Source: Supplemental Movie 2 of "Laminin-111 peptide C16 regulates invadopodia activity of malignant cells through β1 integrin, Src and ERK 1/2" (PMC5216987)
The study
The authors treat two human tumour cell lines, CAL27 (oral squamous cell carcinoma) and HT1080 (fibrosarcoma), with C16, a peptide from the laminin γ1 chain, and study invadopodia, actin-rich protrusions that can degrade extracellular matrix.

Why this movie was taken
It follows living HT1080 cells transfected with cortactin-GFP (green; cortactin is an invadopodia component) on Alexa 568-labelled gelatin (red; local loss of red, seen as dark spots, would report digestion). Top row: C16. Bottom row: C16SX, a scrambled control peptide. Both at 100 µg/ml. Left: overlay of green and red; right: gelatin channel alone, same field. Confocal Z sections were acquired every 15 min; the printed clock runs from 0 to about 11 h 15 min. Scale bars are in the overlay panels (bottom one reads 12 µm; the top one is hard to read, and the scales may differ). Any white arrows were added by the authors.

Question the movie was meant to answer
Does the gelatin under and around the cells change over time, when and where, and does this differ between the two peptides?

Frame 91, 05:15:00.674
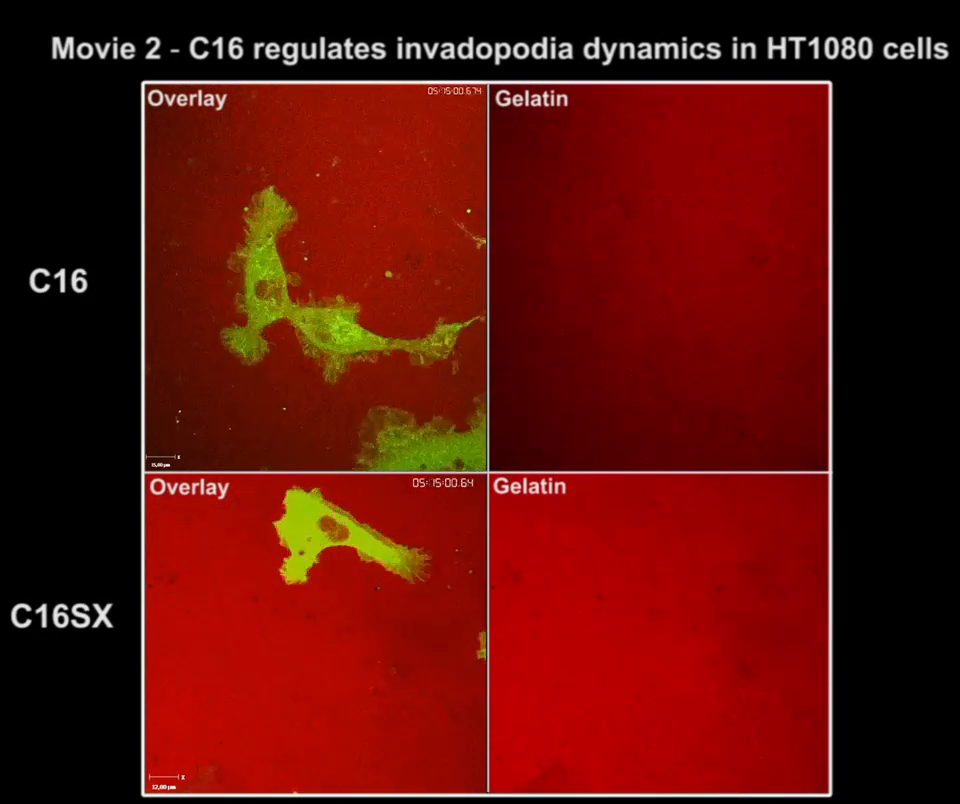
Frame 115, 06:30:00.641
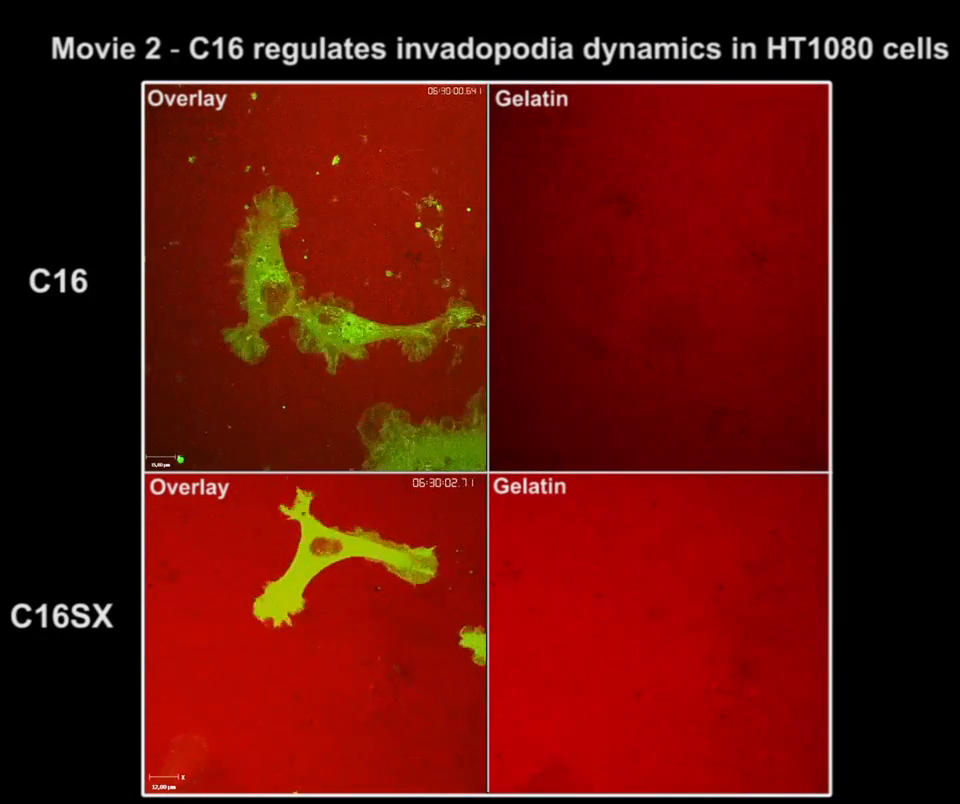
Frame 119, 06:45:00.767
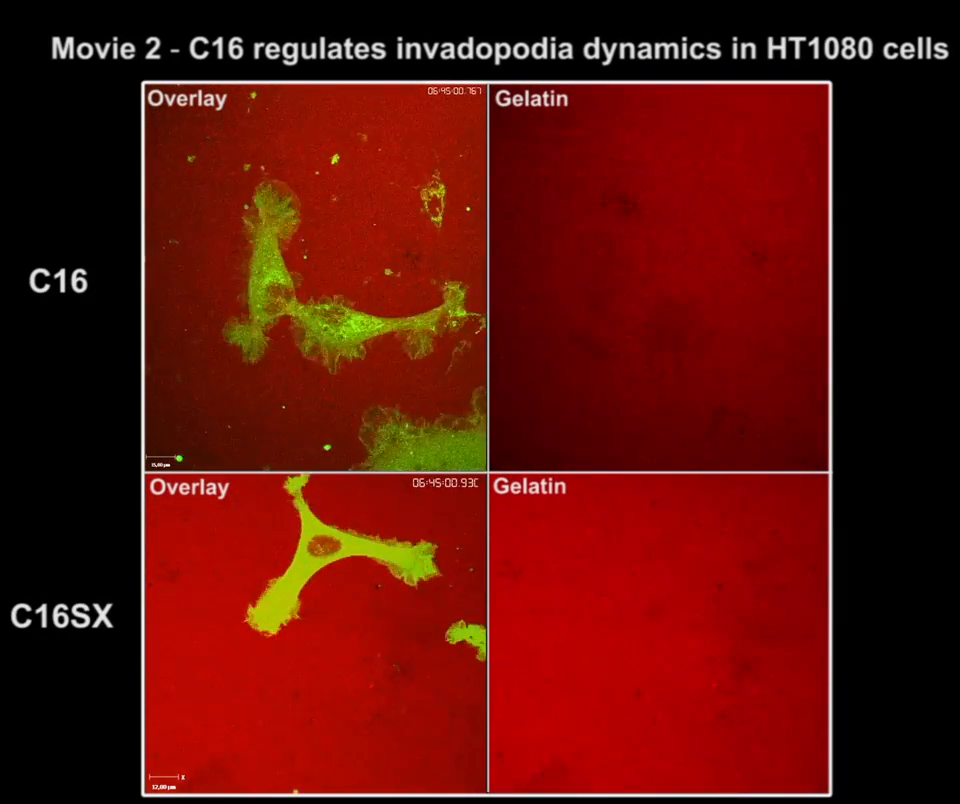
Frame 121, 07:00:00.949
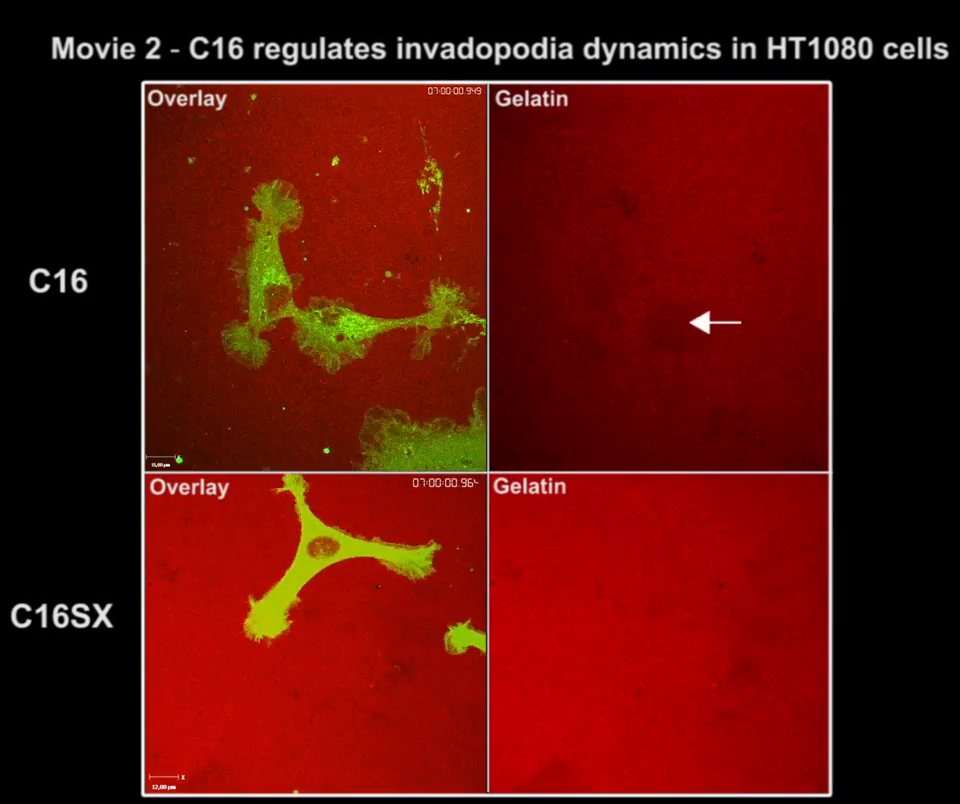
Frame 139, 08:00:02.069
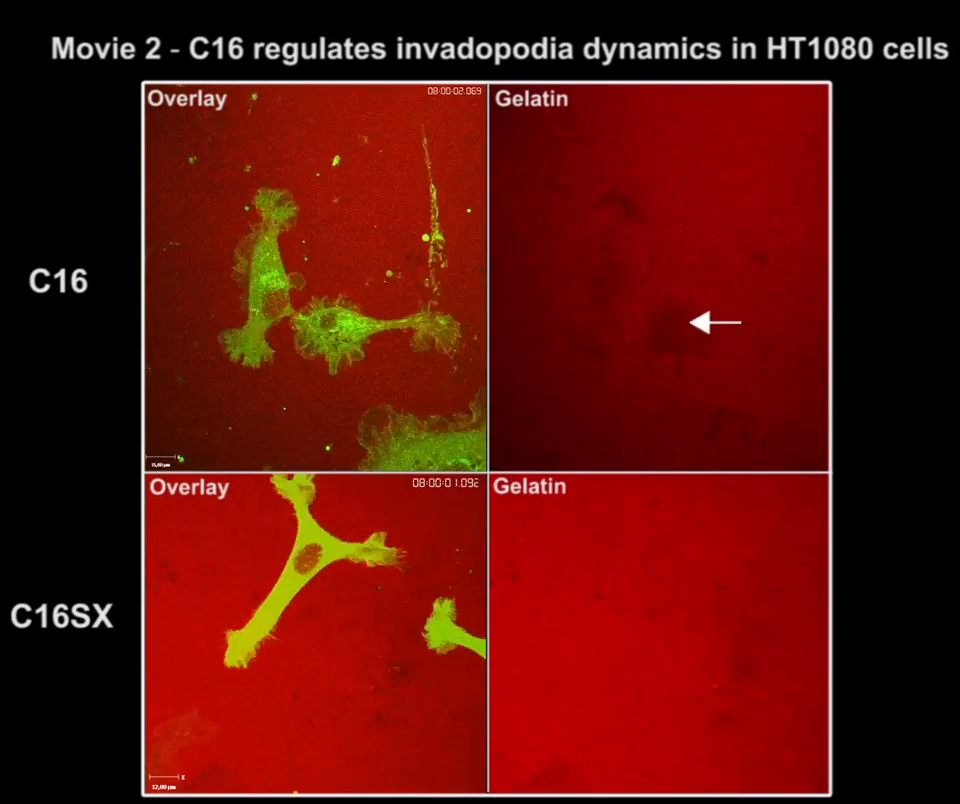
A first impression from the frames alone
A cortactin-rich zone beside the nucleus appears shortly before broad gelatin loss in each C16 daughter. Seen: the sister's cortactin brightens on the stalk side of her nucleus around 5:00-5:15, and gelatin under her body first dims around 5:45. The upper daughter gains a similar bright patch beside her nucleus by about 7:30-8:00, and broad loss under her body begins by 8:00. The order is similar in both cells although the onsets lie more than two hours apart, which a field-wide focus drift would not easily produce. Two of the authors' arrows point close to these zones. Established: invadopodia often form under the cell body near the Golgi and endosomes, and cortactin also acts in the membrane trafficking that delivers MT1-MMP. Inference: the zone may be an assembling invadopodial field or a protease-trafficking hub that precedes digestion. A locally thicker cell could brighten cortactin and shade gelatin together, but shading should be simultaneous, whereas the dimming appears to lag and then deepen.

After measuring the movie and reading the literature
Gelatin loss starts away from bright cortactin patches
In the two daughters of one dividing fibrosarcoma cell a cortactin-bright patch appears beside the nucleus before the gelatin under that patch thins, but in both daughters the first thinning lies elsewhere (under the nuclear side in one, at the far ends in the other), so the patch is not shown to mark or cause the start of digestion.

What could not be tested comes first. The movie has no Z-resolved cortactin, organelle or protease marker, or MMP inhibitor, and the scrambled-peptide cells are clipped in green. Cause is therefore untested, and everything below concerns two sister cells in one field.

A fibrosarcoma cell on labelled gelatin with C16 divides at about 2 h. The first reader proposed that each daughter assembles a cortactin-rich zone beside the nucleus and then loses gelatin there, more than two hours apart.

The zones are real in 2 of 2 daughters. The sister's forms at 4:30-5:00. The upper daughter's is not late: her brightness ratio rises by 5:45, like the sister's. Gelatin loss is real too; it deepens for hours while background boxes stay flat. Shading is unlikely, since the rounded mitotic cell darkened gelatin by only 1-2%, within local spread.

The spatial link fails at onset in 2 of 2. The share of lost pixels under the brightest 15% of the daughter is 0.3 of chance in the sister at 6:00-6:30, and 0.0 to 0.6 of chance in the upper daughter at 5:30-6:45. The sister's loss is centred about 25 pixels from her patch, and her nuclear side leads her patch by 0.75-1 h. The upper daughter's tip leads her patch by about 0.75-1.25 h.

Some results go the other way. The patch does precede loss at its own site in both daughters. After 7:30 loss under the upper patch reaches 1.35-1.45 times chance, and late loss in the sister correlates with green (to -0.73), partly because thin margins lose little. In Movie 1 brightness rises with or before loss, although the strong patch grows afterwards and does not match the loss in place. Movie 5 loses gelatin with no new patch, by eye. Video compression blurs faint onsets, and two onsets, the upper foot and a third cell's edge, shift by hours with threshold.

I infer that the patch is the thick, organelle-rich region of a respreading cell, perhaps with a trafficking pool, while digestion starts elsewhere and spreads under the body. A supply hub acting at a distance is not excluded.

Fig 3C shows the same losses; no passage read mentions the patch, and Fig S1 shows cortactin diffuse with bright ends. The nearest paper opened places invadopodia under and near the nucleus and Golgi (PMC4377574). What remains new is small: the order of patch and distant loss in two sisters.

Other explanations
(a) Patch is an invadopodial field digesting the gelatin beneath it. For: precedes loss at its own ROI in 2 of 2; upper overlap/chance 1.35-1.45 after 7:30. Against: first loss avoids it in 2 of 2; sister's nuclear side leads her patch by about 0.75-1 h at equal threshold. About 10%.
(b) Patch is a trafficking hub supplying protease to other membrane. For: juxtanuclear on the extension side; precedes loss in 2 of 2; Movie 1 brightness rises with or before loss. Against: no marker; the two sisters are not independent; Movie 5 loses gelatin with no new patch by eye. About 18%.
(c) Thick cell shades gelatin. For: could darken gelatin under bodies, and late loss correlates with green (to -0.73 in the sister). Against: the rounded mitotic cell at 1:45-2:00 dims gelatin by only 1-2%, within the ring's 2.3-2.5% spread, while late D is -0.2 to -0.3; early loss avoids the brightest part. About 3%.
(d) Field-wide focus change. For: several sites change within 5:30-7:00. Against: background and stalk ROIs stay flat and losses have cell-specific shapes. About 4%.
Modifiers: compression refreshes gelatin texture at frames 61, 121 and 140, so faint onsets and lags may be late; green bleed into red could mask loss under the patch, but patch D was 0.01 at 4:00 and -0.01 at 5:30, so no clear excess red.

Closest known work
Nearest opened: PMC4377574 (passages): melanoma invadopodia mostly close to nucleus and Golgi, located under the nucleus and reforming in the juxtanuclear area. Same: early digestion under the sister's nuclear side. Differs: resolved invadopodia, no cortactin patch timed against digestion. PMC6015082 (opened passages): MT1-MMP endosomes polarise around the centrosome ahead of the nucleus in MDA-MB-231 and HT-1080 in 3D collagen; different matrix and marker. PMC5216987 (opened): same movie, digestion only. Not opened, search openings only: PMC4847008 (cortactin and MT1-MMP endosomes), PMC6199335 (cortactin in endosomal trafficking), PMC13105138 (preprint; invadopodia and cell-cycle phase). Left as new: only that in two post-mitotic sisters a juxtanuclear cortactin-GFP patch appears before digestion that starts elsewhere.

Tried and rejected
Overlay red as arrow-free gelatin measure: confounded by green. C16SX daughters as patch control: green clipped; C16SX gelatin was not quantified. Recovery after cell departure: no eligible pixels. My first draft said first losses in three cells cluster within an hour; a check shows the foot and third-cell onsets depend on threshold, so that is dropped. It also said Movie 1 argues against the order; its brightness in fact rises with or before loss. Failed or partly failed scripts: checks (19 and 20 gave the centroids and kymographs used).

